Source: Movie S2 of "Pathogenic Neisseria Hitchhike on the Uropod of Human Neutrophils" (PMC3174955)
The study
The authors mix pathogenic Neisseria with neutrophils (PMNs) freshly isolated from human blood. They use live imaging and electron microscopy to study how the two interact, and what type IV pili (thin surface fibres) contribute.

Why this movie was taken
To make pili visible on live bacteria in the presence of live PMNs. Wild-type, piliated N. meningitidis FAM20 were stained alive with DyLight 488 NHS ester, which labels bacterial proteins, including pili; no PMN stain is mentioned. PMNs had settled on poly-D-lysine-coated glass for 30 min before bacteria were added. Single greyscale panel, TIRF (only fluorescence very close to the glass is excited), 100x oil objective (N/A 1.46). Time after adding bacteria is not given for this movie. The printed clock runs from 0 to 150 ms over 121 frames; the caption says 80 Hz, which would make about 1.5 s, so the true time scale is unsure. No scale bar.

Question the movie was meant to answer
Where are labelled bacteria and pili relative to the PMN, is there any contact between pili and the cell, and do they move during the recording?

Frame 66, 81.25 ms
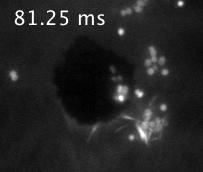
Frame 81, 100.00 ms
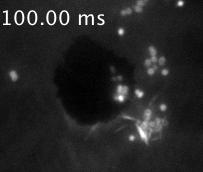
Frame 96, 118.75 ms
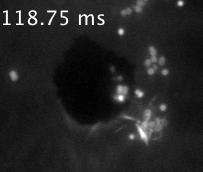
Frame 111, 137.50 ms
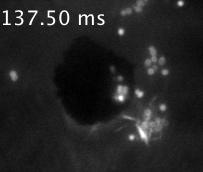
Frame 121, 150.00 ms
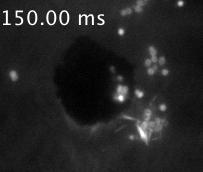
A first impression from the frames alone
Adjacent footprint cocci change signal in opposite directions, as if a pair tips beneath or inside the cell. Seen: the two dim cocci start similar. From about frame 73 the inner one sinks to about half or less, while its neighbour nearer the cell edge brightens, and both then hold their new levels. Bleaching cannot produce the gain, and firmly attached cocci elsewhere fade slightly. Known: TIRF excitation falls off steeply with height, so tens of nanometres would be enough. Inference: a diplococcus is slowly tilting, driven by the basal membrane, a phagosome or pili. The change is smooth, unlike the rapid flicker of the tethered coccus outside, which suggests confinement.

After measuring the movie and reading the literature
Paired bacteria at a neutrophil see-saw in brightness
In one very short recording, one of two touching meningococci under or inside a human neutrophil faded by half while its partner brightened by half, which may mean that the pair tipped by a few degrees, although this happened once and could be two separate movements.

What could not be tested comes first. There is no epifluorescence channel, no membrane or outside-bacteria stain, no inhibitor and no second TIRF movie, so height, location, driver and repetition are open. This is one exchange in one pair in one cell.

That exchange is real. In the dark neutrophil footprint, from about frame 73, the inner of two touching dim cocci falls from 58 to 31 and the outer rises from 68 to 103 after bleach correction; the sum changes little, 126 to 133. The outer gains even without correction. Drift is at most 0.06 px. Of 20 neighbouring spot pairs this one changes most, and the 17 that lie outside the footprint and are not background haze change their log-ratio by at most 0.07, against 1.01. A steady pair added at four footprint sites stayed steady, and dimming only its inner spot did not lift the outer (4 of 4).

Several measurements go against a simple see-saw. The cocci do not start similar: the outer is 1.5 times brighter. Before frame 60 they vary independently (r = 0.03), and there is no fast anticorrelation. The later r of -0.95 looks strong, but smooth traces correlate by chance: surrogates give P = 0.013 for the whole movie and 0.064 after frame 60. The edge of the bright cluster rises about 10% with the outer coccus, too little to explain a rise of about 50% but not zero. The inner coccus also shifts about 1 px sideways.

Tipping of a diplococcus in the evanescent field remains the best explanation, at about 60%. Comparable opposite log changes at constant spacing are what a rigid pair would give. With assumed optics it means 75-210 nm of relative height, or 4-16 degrees. Two independent height changes are the main rival, at about 20%; a third dim coccus nearby changes on its own.

Cause is untested. Thermal tipping of a loosely held bacterium would be enough. Persistence beyond a random walk comes from one episode chosen after the fact, and smoothness does not prove a phagosome. The time scale is uncertain tenfold.

The source paper uses this movie only to show pili at the uropod. Fig 4A seems to show the same cell with the footprint cocci rearranged and the outside cluster unchanged, which fits loosely held bacteria. Phagosome cargo rotation is already measured with two-part particles in macrophages (PMC9512794). What is left as new is one possible natural example, at a neutrophil. Alternating TIRF and epifluorescence with an outside stain would settle it.

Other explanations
1. Two cocci (separate, or flexibly joined) change height independently and the timing coincides: about 20%. For: r = 0.03 before frame 60, surrogate P = 0.064 after it, and the third dim coccus in the footprint dips about 20% and partly recovers without following either partner (r = 0.06 and -0.03). Against: near-conserved sum and steady spacing. 
2. The basal membrane or cytoplasm lifts one coccus or shifts both: about 12%. Still a height change; not separable here. The local background barely moves, and my footprint edge tracking was too coarse to decide. 
3. Optical or analysis artefact, including evanescent light scattered by the bright cluster: about 6%. For: the cluster edge and glare rise 6-10% after bleach correction with the same time course. Against: size, opposite signs 6 px apart, injection tests. 
4. Dye brightness change, for example phagosome pH: about 2%. It would not make the neighbour gain. 
Drive: passive thermal tipping of a loosely held pair suffices, as free rotation would be much larger in the same time (inference). The log-ratio is more persistent than a random walk (step autocorrelation 0.62, P about 0.0003), although its range is only marginally unusual for one (P = 0.048). One post-hoc episode; slow membrane undulation would also do it.

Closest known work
Nearest opened: PMC9512794 (passages). Two-part snowman particles report in-plane and out-of-plane rotation of phagosomes in macrophages. Same: a two-part cargo read as an orientation gauge in a phagocyte. Different: engineered particles, projected spacing not TIRF intensity, not neutrophils, not Neisseria, and internalisation is known there. 
Left as new: one possible out-of-plane tip of a natural diplococcus at a neutrophil, seen as opposite TIRF signals. 
PMC4449605 (passages): FAM20 and gonococci with the same NHS dye in TIRF, crawling by pili on poly-D-lysine glass. Same strain, stain and optics; no host cell and no tilt signal in the passages read. 
PMC12647851 (keyword search): meningococcal pili and host membrane tubulation; nothing on tipping came back. 
PMC4595625 (abstract only): two-wavelength TIRF gives structure height. Same principle. 
PMC6581867 (abstract only): pilus retraction stands Caulobacter upright on a surface within seconds.

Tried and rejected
Rejected as the full cause: bleaching (the outer gains uncorrected), drift, saturation, repeated frames, fit cross-talk (injection), glare from the cluster (too small, same sign for both cocci; a 6-10% bleach-corrected rise remains unexplained and may be over-correction), and a footprint-wide effect (the third coccus does not follow). 
Not decisive: footprint edge tracking. 
Withdrawn or weakened: the circular-shift test of a check was too lenient for such smooth traces; phase-randomised surrogates give P = 0.013 and 0.064. The first fit's large sideways move (y 78.3 to 76.8) was partly contamination by the upper coccus; the three-spot fit gives about 1 px, with residuals of 3-4 grey levels. The spread exponent of about 1.7 is inflated by 5-frame averaging.

